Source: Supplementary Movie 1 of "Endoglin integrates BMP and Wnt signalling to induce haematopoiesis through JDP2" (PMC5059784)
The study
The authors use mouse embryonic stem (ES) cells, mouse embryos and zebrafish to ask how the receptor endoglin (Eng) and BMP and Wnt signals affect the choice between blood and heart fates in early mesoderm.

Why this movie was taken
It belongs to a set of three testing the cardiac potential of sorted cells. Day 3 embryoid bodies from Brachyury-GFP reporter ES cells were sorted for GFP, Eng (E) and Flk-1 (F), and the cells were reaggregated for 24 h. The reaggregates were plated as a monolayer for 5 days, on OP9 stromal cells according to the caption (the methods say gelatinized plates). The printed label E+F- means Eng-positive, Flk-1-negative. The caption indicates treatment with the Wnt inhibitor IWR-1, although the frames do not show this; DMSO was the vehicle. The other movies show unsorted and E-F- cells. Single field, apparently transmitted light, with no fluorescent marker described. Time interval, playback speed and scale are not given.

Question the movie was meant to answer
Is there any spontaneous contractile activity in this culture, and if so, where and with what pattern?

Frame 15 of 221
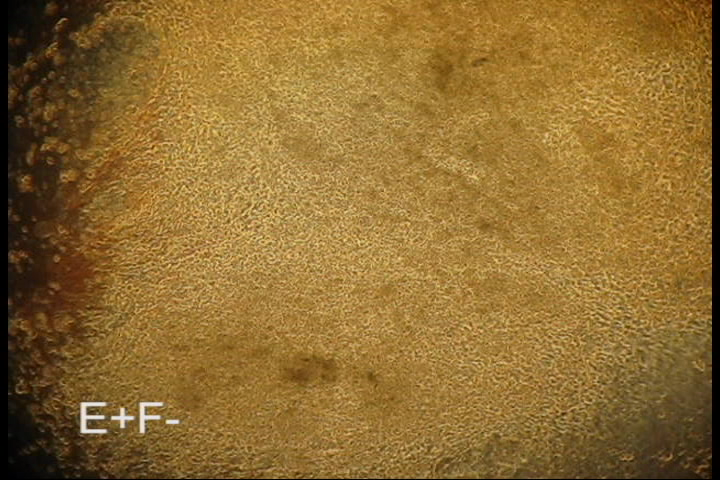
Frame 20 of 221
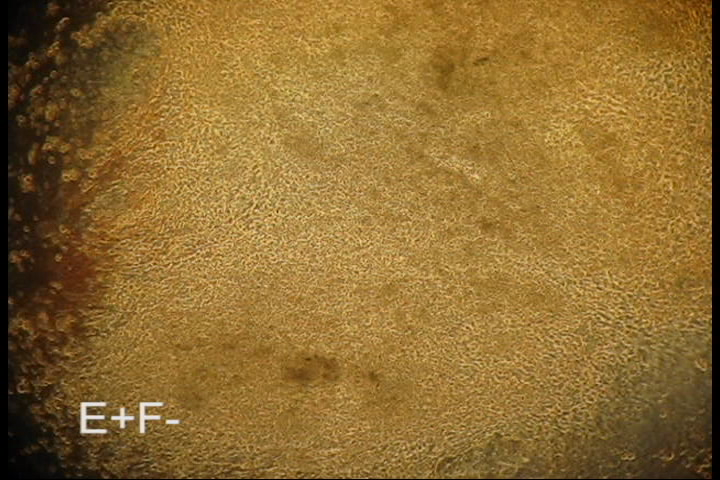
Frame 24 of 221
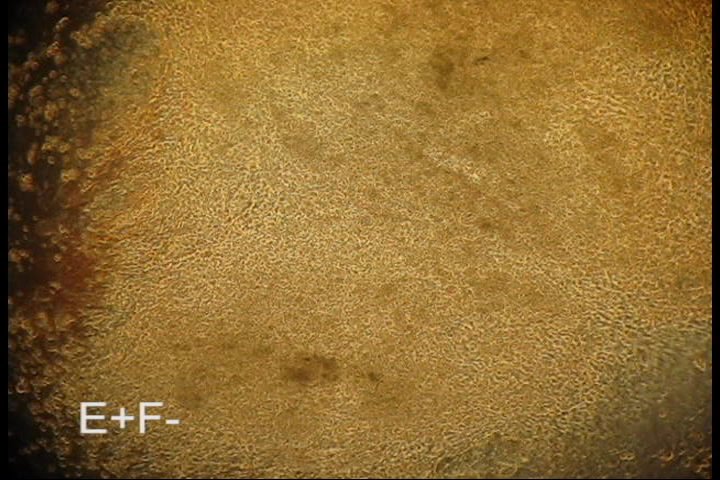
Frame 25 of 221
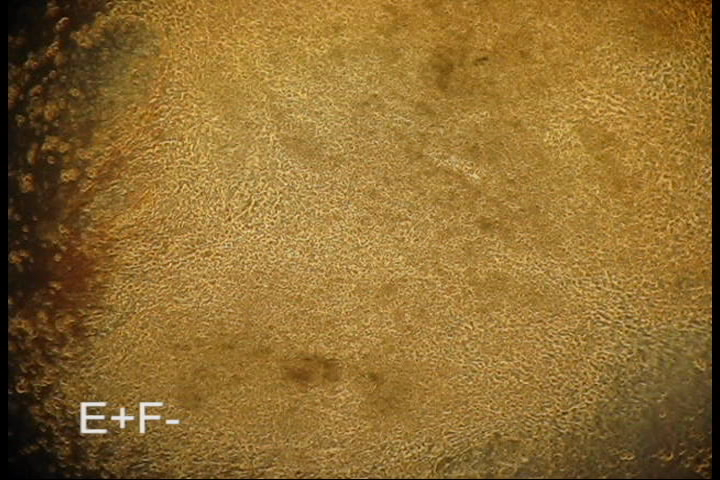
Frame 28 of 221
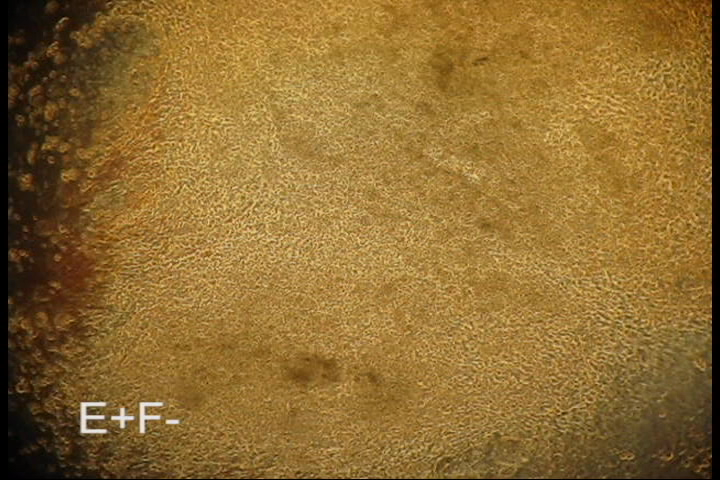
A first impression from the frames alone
Some part of the sheet is contracting in almost every phase of the cycle, as a circulating wave would produce. Frame-by-frame notes: the area by the margin peaks near frames 8, 25 and 43, and the far site follows about 7 frames later (15, 32, 50). Weak shortening closer to the lower band comes around 35 to 36, and the far end of the band contracts near 39, just before the next beat of the area by the margin. The steps add up to roughly one 17.4-frame interval, and the order repeats through the movie. Established knowledge: activation that spans the whole cycle and hands over to the next beat is a hallmark of re-entry, whereas a focal pacemaker usually leaves a silent gap. Inference: a stable circuit could pace this stem-cell sheet. A focal source with a slow, winding route is not excluded, because motion shows contraction and not excitation.

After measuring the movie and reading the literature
Heart-cell sheet with no pause between beats
In one dish of heart cells grown from sorted mouse stem cells, some part of the sheet is shortening at every moment of the beat because the contraction crosses it so slowly; this could come from a wave going round in circles but does not show one.

What cannot be settled comes first. The movie shows contraction, not excitation; there is one field, no scale or frame interval, and no stimulus or cut. The one available test for a closed circuit came out against it: when only tissue with timing stable between halves of the recording is kept, 0 of 12 settings close a loop.

The observation itself is sound. Cells sorted as Eng-positive, Flk-1-negative beat every 17.43 frames, locked 1:1 at 10 of 10 sites with 0.09-0.18 frame scatter. Neither of the 2 control movies beats. The reader's timings hold at all 4 sites. Sharply shortening tissue is present in 17 of 17 slices of the cycle, and still in 17 of 17 when restricted to timing-stable tissue (5,706 of 5,798 grid cells). The method does not create this: the unsorted movie gives none, two injected synchronous patches fill 2 of 17 slices, and an injected circulating wave fills 17 of 17 with 8 of 8 probe times correct within 0.2 frame.

The step from no silent gap to a circuit is weaker. A contraction front moves round the right arc, leftward along the lower band and up at the lower left. Its unbroken part alone lasts 18.2 frames, just over one cycle, at the lower threshold and 15.9 frames, just under, at the higher one. If small gaps are bridged it exceeds one cycle in 11 of 12 settings, but two cycles in only 3. When conduction takes this long, an ordinary pacemaker also leaves no pause. The reader's own loop fails: its last step jumps about 400 pixels between sites that share a phase, while the band wave runs the other way.

A smaller loop at the upper left remains possible. It closed in 4 of 12 loose settings, but random-phase maps did so in 1.7-77% of trials there, and one link is poorly reproducible (r=0.68). The mid-field link between upper patch and right arc is also unstable (14.2 against 10.0 frames), so even the single continuous route is partly inferred. The top edge may be an entry from outside the field.

My reading: slow, winding conduction through patchy young muscle, with a focal or out-of-field driver likelier (65%) than re-entry (30%). In the text passages, Figures 1 and 3 and Supplementary Figures 1 and 3 that I examined, the paper reports beating and Tnni3 but no wave pattern. Circulating waves are known in human sheets (PMC5715012), rat monolayers and human rings. What is new is only this instance, in one culture, and a calcium-dye recording over a wider field would be the next step.

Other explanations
1. Re-entry (about 30%). For: full-cycle coverage, steady rhythm, a candidate loop at upper left (novel_case). Against: 0 of 12 closures on stable cells; weak links; motion only.
2. Passive pulling or recoil by strong patches. Against: weak sites show sharp single dips while both strong patches are relaxed; injected synchronous patches fill only 2 of 17 bins. For: it does explain broad waveforms at (190,400), (180,210), (250,280) and (350,240). The simulation used local displacement, not a full elastic sheet. About 4% as a full account.
3. Independent pacemakers with fixed offsets. Against: 0.09-0.18 frame scatter and no relative drift over 10-11 beats. About 2%.
4. Camera shake or repeated frames. Against: still tissue subtracted, no identical frames (minimum difference 3.79), controls flat. About 1%.
5. Excitation-contraction delay that differs between areas (reported in PMC7511828). Could distort the map; about 3% as main cause.

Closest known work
Nearest: PMC5715012 (passages read), human iPSC cardiac sheets with non-myocytes; anchored and meandering spiral waves seen by label-free motion imaging. Same: circulating contraction sought by motion in mixed stem-cell tissue. Differs: human, drug-induced, complete spiral plus field potentials; here the loop is not shown.
PMC4452796 (passages read): neonatal rat monolayers, spontaneous re-entry with slow zones; optically mapped full loop.
PMC7070090 (passages read): human iPSC rings with one or two circulating waves and no long rest; engineered ring, calcium imaging.
PMC7511828 (passages read): contraction order need not match excitation order.
Left as new: only that this Eng+Flk-1- mouse culture, in one field, contracts through the whole cycle. Ten open-literature searches by title and abstract found no description of it.

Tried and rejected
- Reader's literal circuit: last step has no connecting front.
- Large loop up the left margin: no active dips there.
- Small lower loop around the dark cluster: broad, passive-looking waveforms.
- Upper-left loop: closes in 4 of 12 loose settings, 0 of 12 after the stability filter.
- My earlier claim of a continuous two-cycle path: narrowed; 3 of 12 settings reach two cycles. Chain length beat random-phase maps (at most 5%) in 7 of 12 settings and did not in 5, partly because the null keeps each island's own gradient.
- Passive recoil or fitting artefact as source of full coverage: rejected by injected patches.
- Beat jitter to find the leader: shared by most sites, possibly camera timing.
- Conduction speed: no scale or frame interval. Frames 1-20: shifted, not interpreted.

